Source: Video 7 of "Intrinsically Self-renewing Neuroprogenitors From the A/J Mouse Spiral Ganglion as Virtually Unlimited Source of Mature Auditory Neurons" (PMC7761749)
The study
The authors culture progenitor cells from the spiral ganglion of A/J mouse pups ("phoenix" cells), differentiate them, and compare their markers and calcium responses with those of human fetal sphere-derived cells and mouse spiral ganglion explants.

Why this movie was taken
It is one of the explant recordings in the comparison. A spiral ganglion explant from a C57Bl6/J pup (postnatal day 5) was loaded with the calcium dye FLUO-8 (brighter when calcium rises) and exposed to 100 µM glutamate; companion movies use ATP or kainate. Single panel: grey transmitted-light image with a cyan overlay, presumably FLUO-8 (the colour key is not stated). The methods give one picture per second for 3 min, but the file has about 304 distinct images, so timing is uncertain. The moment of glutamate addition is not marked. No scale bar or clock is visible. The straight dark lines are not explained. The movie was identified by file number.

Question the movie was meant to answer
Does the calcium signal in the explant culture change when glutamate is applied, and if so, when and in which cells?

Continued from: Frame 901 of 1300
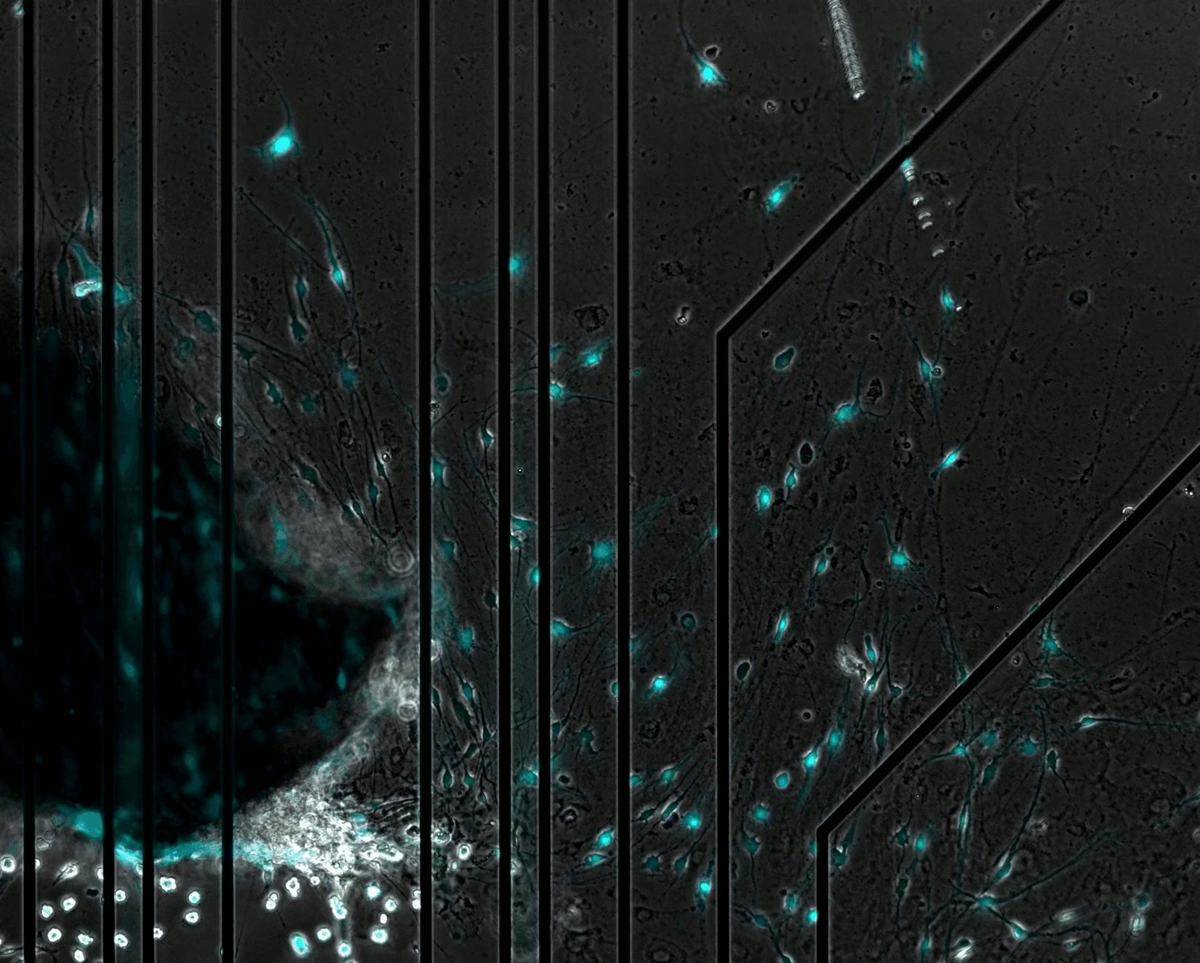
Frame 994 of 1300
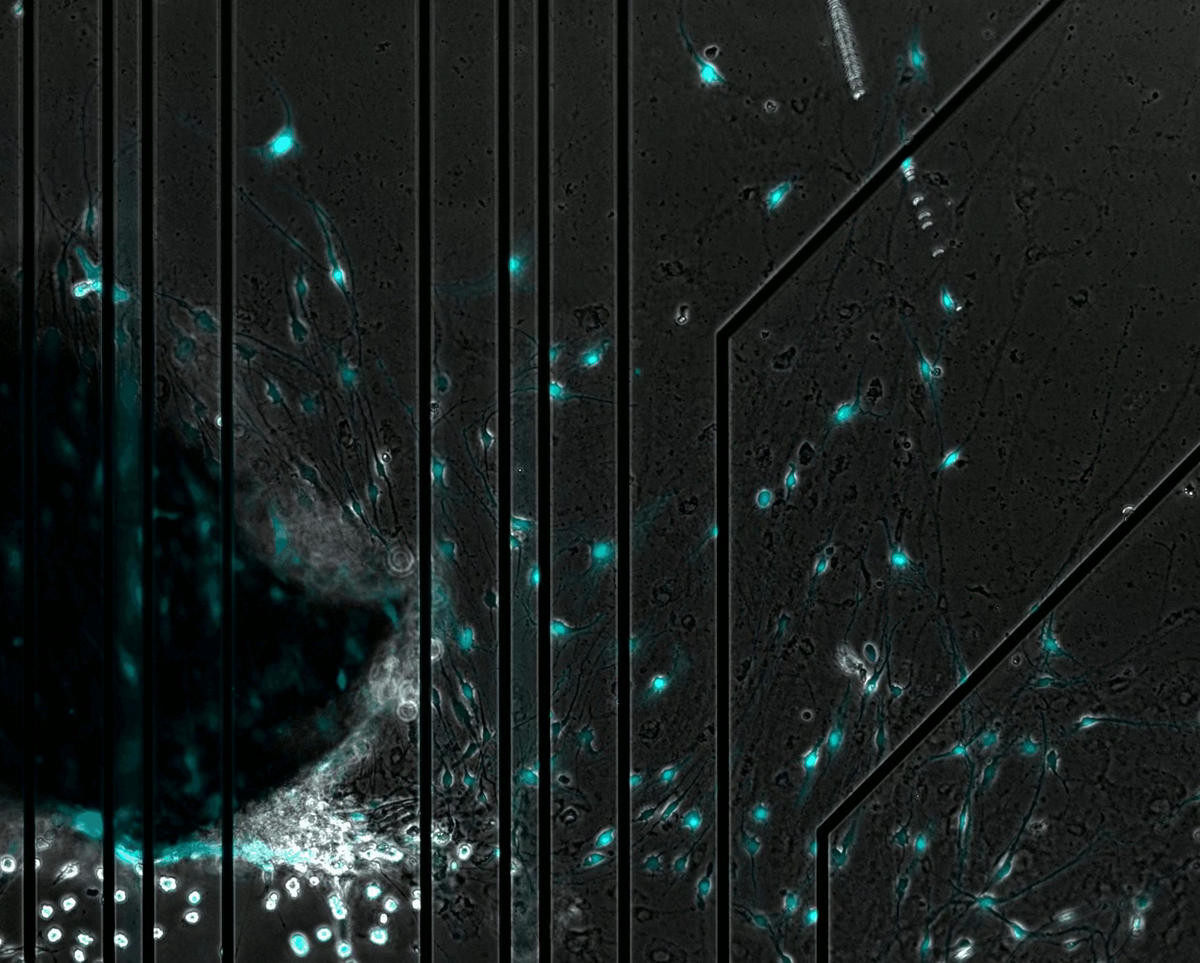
Cells keep failing, though fewer in this step, while calcium continues to rise in most of those still intact. Nearly every rimmed or dark oval present at 901 in the central and distant outgrowth, including the one that had just rounded up beside the spindle group, has collapsed to a faint or ragged remnant. Swelling therefore seems irreversible, ending when the membrane tears and the last dye escapes.

New cells are still entering it. One brightly loaded compact cell becomes a dimmer, rimmed circle. A spindle cell that had been losing presumed FLUO-8 signal since a strong peak at 850 becomes a dark oval, so dye can leak gradually before swelling is obvious. A tapered bright cell fades to a trace without a visible swollen stage, which may fall between images. The culture is unchanged through 947, switches by 963 and then holds.

About four in five intact cells gain signal, so the load on survivors is still growing. The process-bearing cell above the core keeps its bright body although its upper process is thinning away from the tip, and the long-process upper cell stays bright. Raised calcium alone therefore does not predict prompt death; these cells may have stronger buffering or volume control.

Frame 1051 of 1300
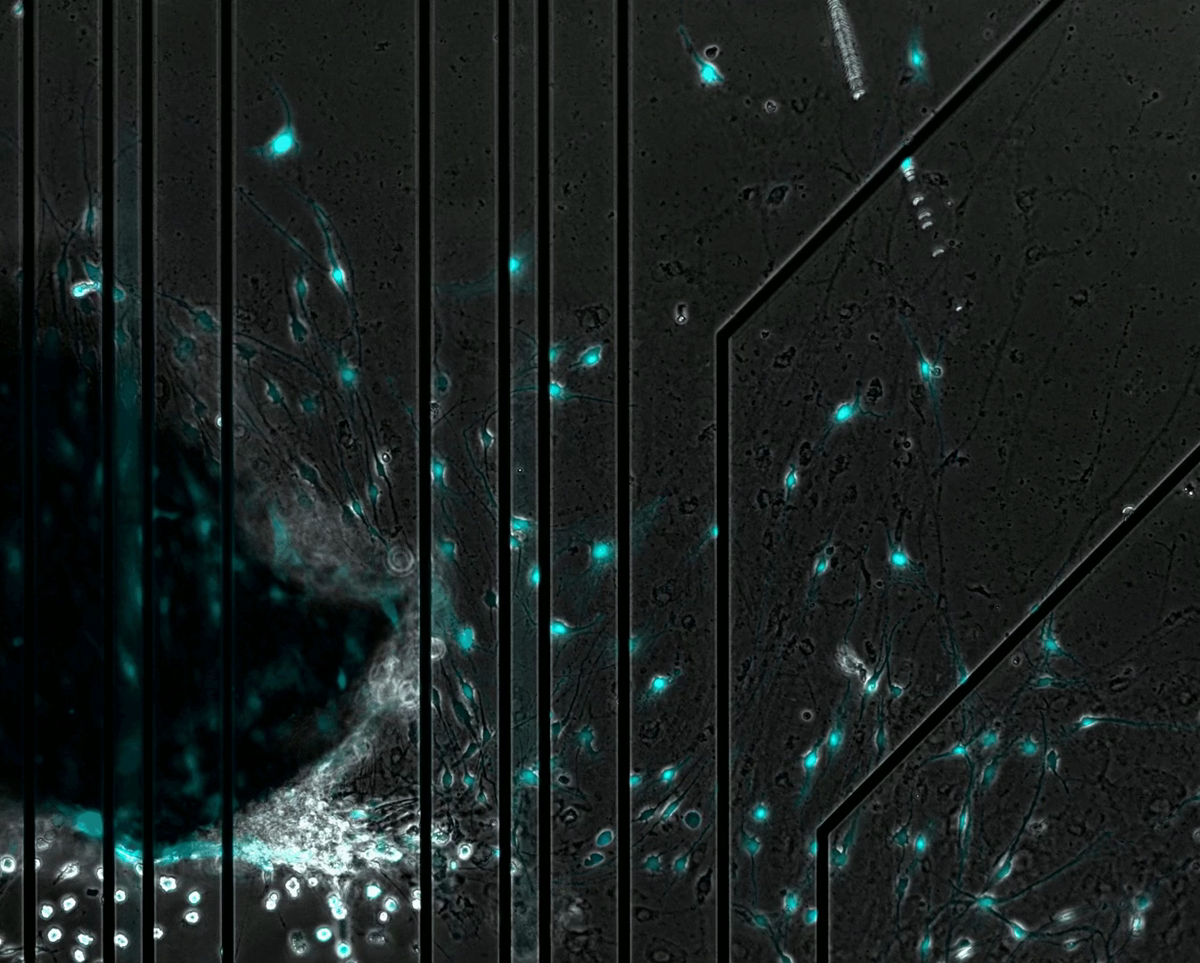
More cells are crossing from high calcium into membrane failure. Two strongly loaded cells in the upper and far outgrowth become dim, rimmed ovals by 1003, hold through 1041, and are dark or faint remnants by 1051. The same cells thus pass from calcium load to swelling and dye escape to collapse, probably as failing ion pumps let in water. A neighbour farther down dims at 1003 while keeping its tapered shape, then becomes a remnant without a visible swollen stage; gradual leak or partial calcium clearance could precede its rupture.

The rimmed circle seen at 994 is gone by 1003, and a bright cell in the lower central outgrowth is newly swollen at 1051. A loose round cell below the core also loses its presumed FLUO-8 signal, so injury is not restricted to attached outgrowth.

The process-bearing cell above the core keeps its bright body but has lost the outer part of its upper process, so it is degenerating from the far end while its body survives. The long-process upper cell remains bright. This still favours general stress with unequal resistance over neuron-selective glutamate toxicity.

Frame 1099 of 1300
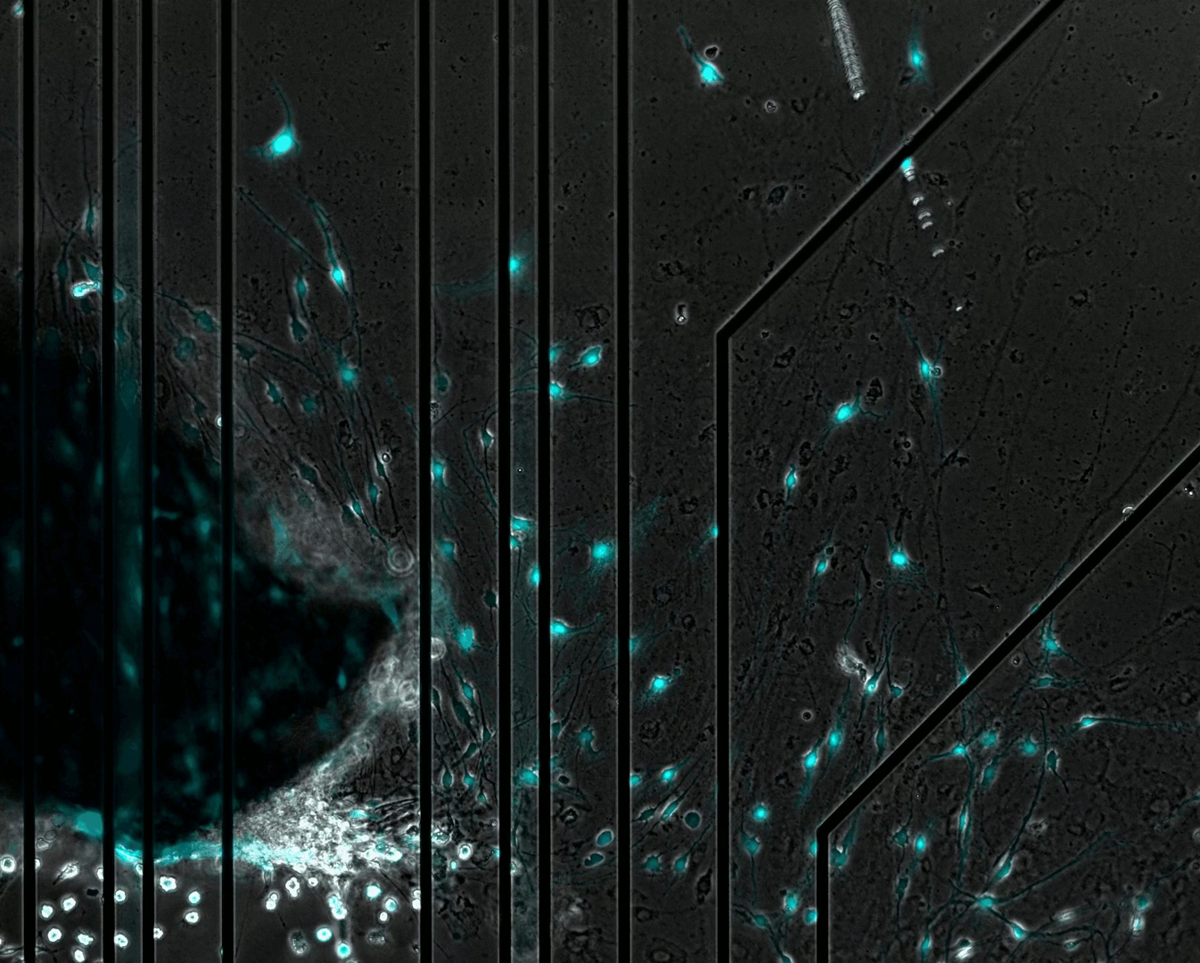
The culture shows no new calcium rise, swelling or rupture over this interval. The swollen ovals in the lower central outgrowth keep their rims and dim presumed FLUO-8 signal, the strongly loaded outgrowth cells stay bright, and the process-bearing cell above the core and the long-process upper cell keep their bright bodies. The spots inside the explant and along its lower rim differ only by flicker.

This is probably a repeated image rather than a pause in the injury, because even the loosely attached round cells, which living cultures and moving fluid tend to shift, stay exactly in place. The stillness therefore says nothing about whether pumps have recovered, or whether bright cells are holding a genuine calcium plateau. The order from calcium load to swelling to collapse is supported by earlier steps, but the time spent in each stage cannot be read from held images.

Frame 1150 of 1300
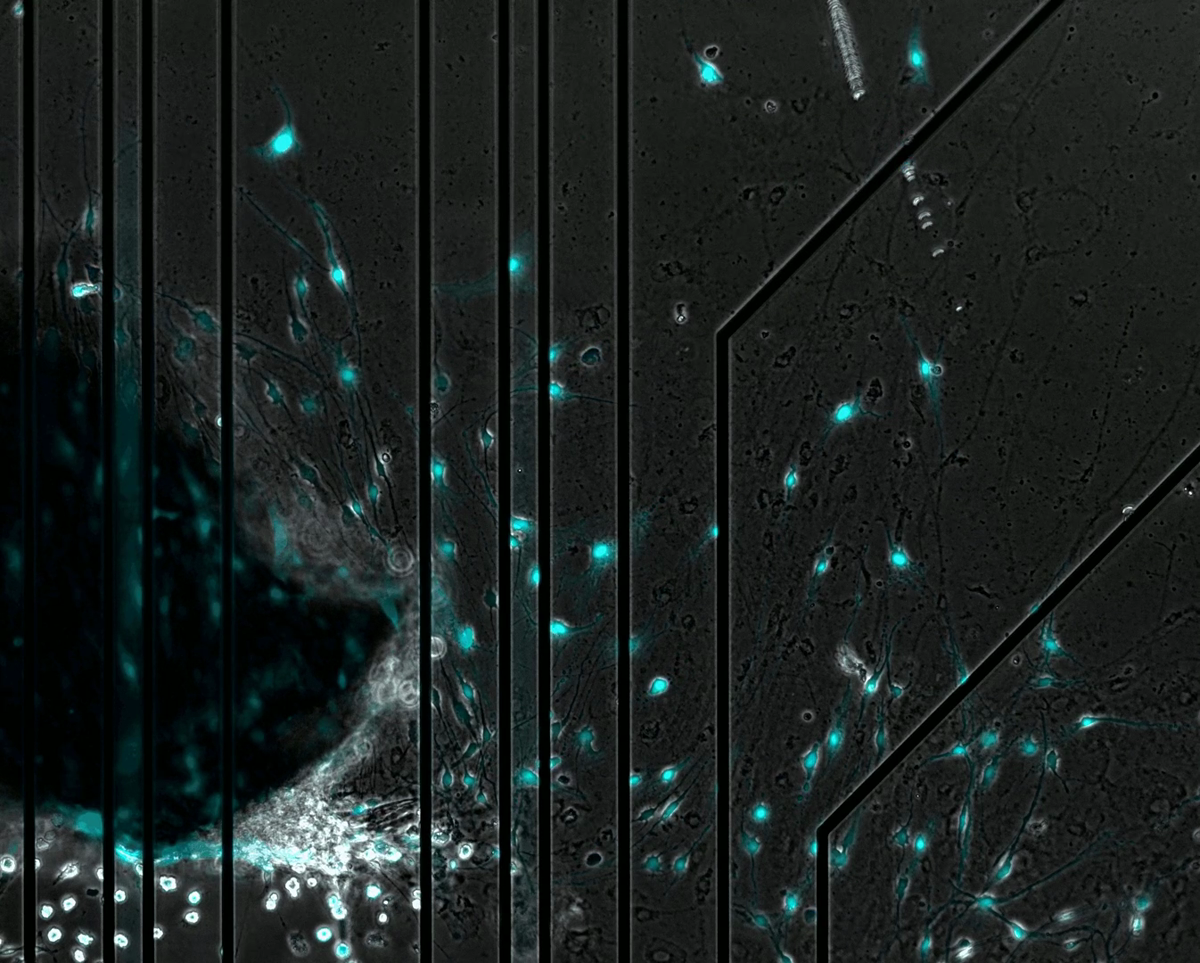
Membrane failure has resumed, again without a new shared calcium rise, and one cell now shows a step that was hard to see before. A strongly loaded cell in the central outgrowth becomes compact and gains a bright phase edge by frame 1107, yet keeps its presumed FLUO-8 signal to 1150. Rounding can therefore precede dye loss, probably as the cytoskeleton and adhesions give way while the membrane still holds.

Farther up the outgrowth, a bright cell has become a dimmer, rimmed oval by 1107 and a dark one by 1150, again consistent with dye leaking from a swelling cell. Of the ovals held in the lower central outgrowth at 1099, one has collapsed to a dark remnant by 1107, while two nearer the explant keep their rims but lose more dye; one of these is gone by 1150. A bright spot at the end of the beaded fibre disappears by 1150; if it was a cell, it ruptured or detached.

The process-bearing cell above the core and most loaded neighbours keep bright cell bodies, so raised calcium still does not predict when, or whether, a cell fails.

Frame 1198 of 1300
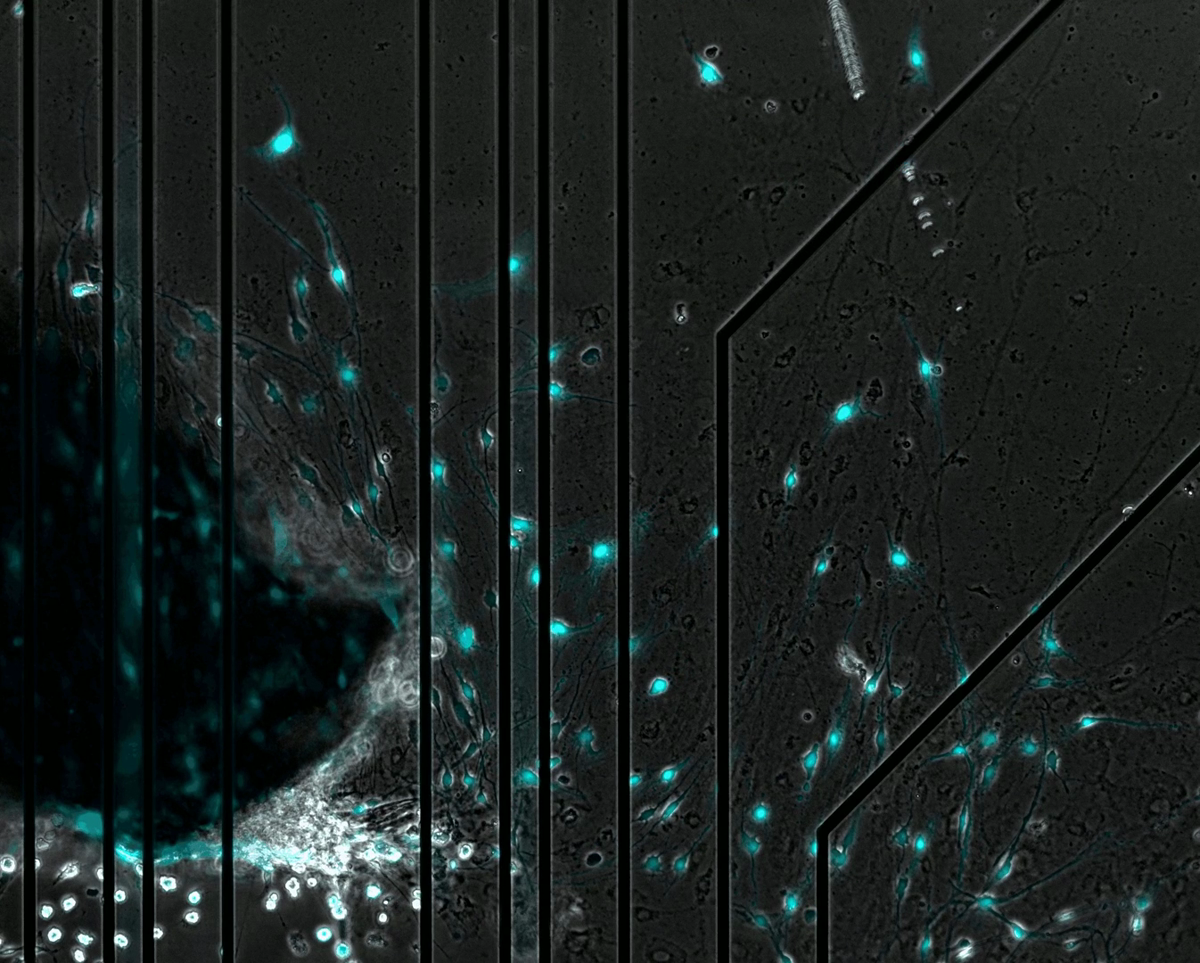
The culture shows no new calcium rise, swelling or rupture over this interval. The compact, phase-bright cell in the central outgrowth keeps its strong presumed FLUO-8 signal, the recently darkened oval farther up the outgrowth does not collapse further, and the process-bearing cell above the core and the long-process upper cell keep their bright bodies. The explant's internal spots and lower rim vary no more than flicker.

Even the loosely attached round cells below the core stay exactly in place, so this is probably another repeated image. The rounded cell's retained dye therefore does not show that its membrane has survived longer, nor do the bright cells demonstrate a sustained calcium plateau. What remains supported is only the order of injury: calcium load, rounding or swelling, dye loss, then collapse. Nothing here helps separate glutamate-driven calcium entry from a general stress.

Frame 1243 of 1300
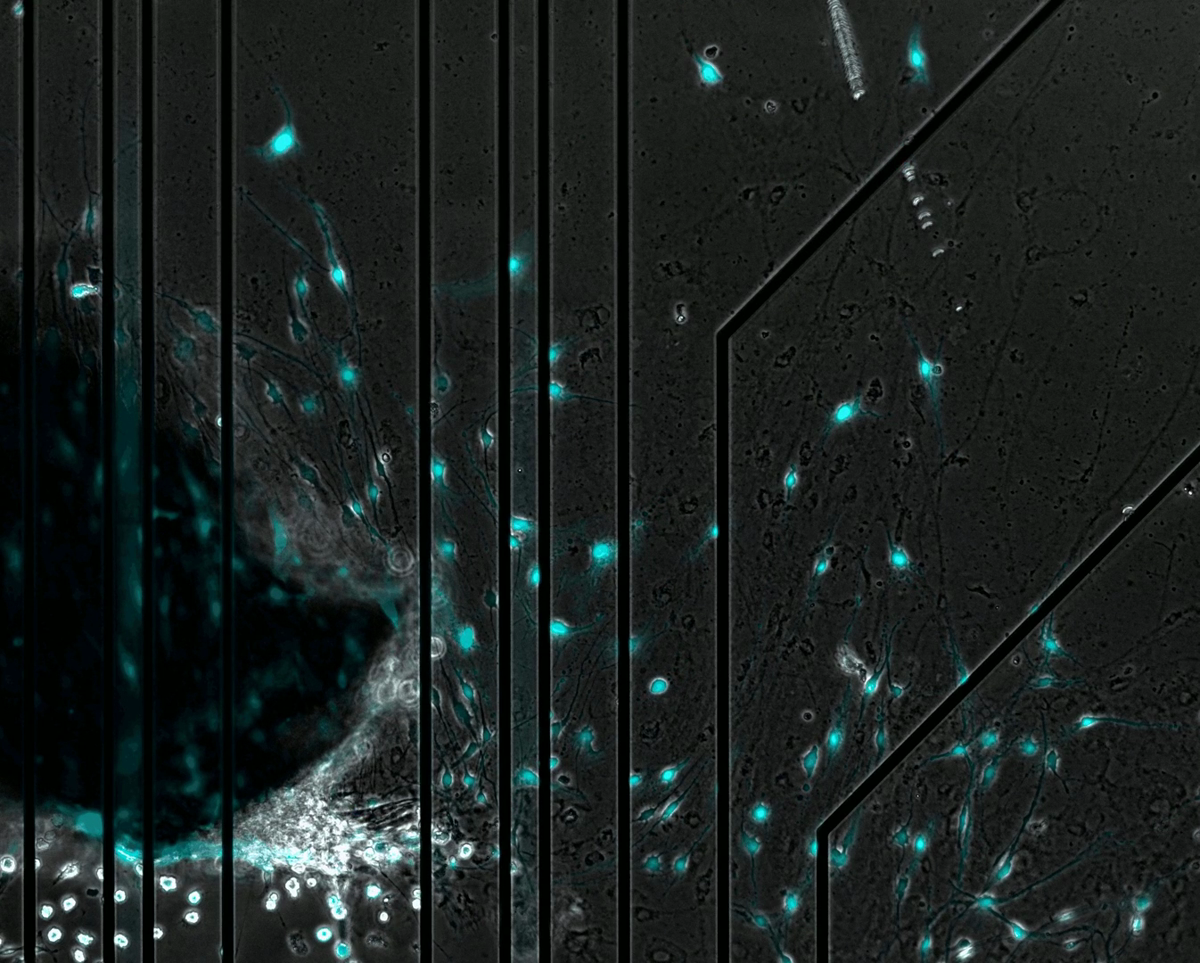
Two cells that had already lost most of their dye have now collapsed, completing the injury sequence without any new shared calcium rise. The darkened oval farther up the outgrowth, unchanged at 1198, is gone apart from a faint trace, and a dark oval near the explant's lower rim disappears by 1205. Their rims vanish in place, which fits a swollen cell tearing open, although detachment would leave a similar gap. A faint, spread cell in the central outgrowth also shrinks to a small spot of presumed FLUO-8 signal, probably through leakage.

The compact cell below it looks rounder by the end but keeps its dye, so its membrane probably still holds as it loses its grip on the substrate. The process-bearing cell above the core and most other loaded cells keep bright bodies, but a long-process cell in the upper outgrowth has now lost the outer part of its process, which had become beaded. Failure is therefore still staggered among individual cells and can start in the processes, which fits unequal resistance to a lasting stress better than a fresh glutamate response.

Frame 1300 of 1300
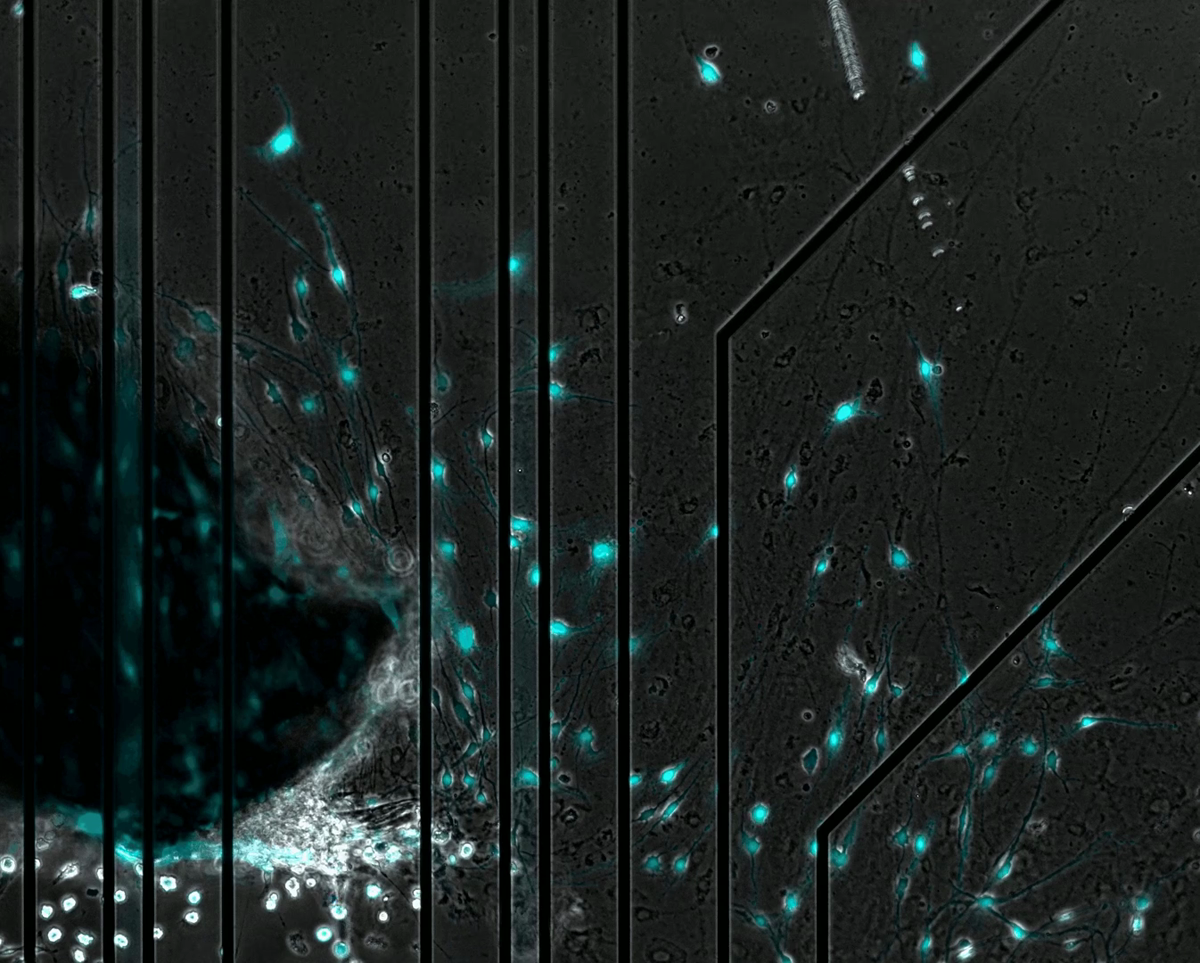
The compact cell in the central outgrowth now completes the injury sequence, linking its stages within one cell. It rounded up while still loaded, loses much of its presumed FLUO-8 signal by frame 1253, keeps its phase rim through 1291, and by 1300 is a dark, ragged remnant. Its membrane therefore probably leaked dye before it tore, as failing pumps let ions and water in.

Other cells are at different stages. A tapered cell in the lower spindle group becomes a dark, rimmed oval, and one in the far upper outgrowth draws in its tapered end and becomes compact while staying bright, probably the early rounding step. A round cell beside the explant's tip disappears by 1300, through rupture or detachment.

The process-bearing cell above the core and the long-process upper cell end with bright bodies but shortened, broken processes, so they are survivors only in part. The recording thus shows a calcium rise in nearly all cells followed by staggered death in about half, but without a marked addition time, cell markers or a no-glutamate control, it cannot separate glutamate signalling from general stress.

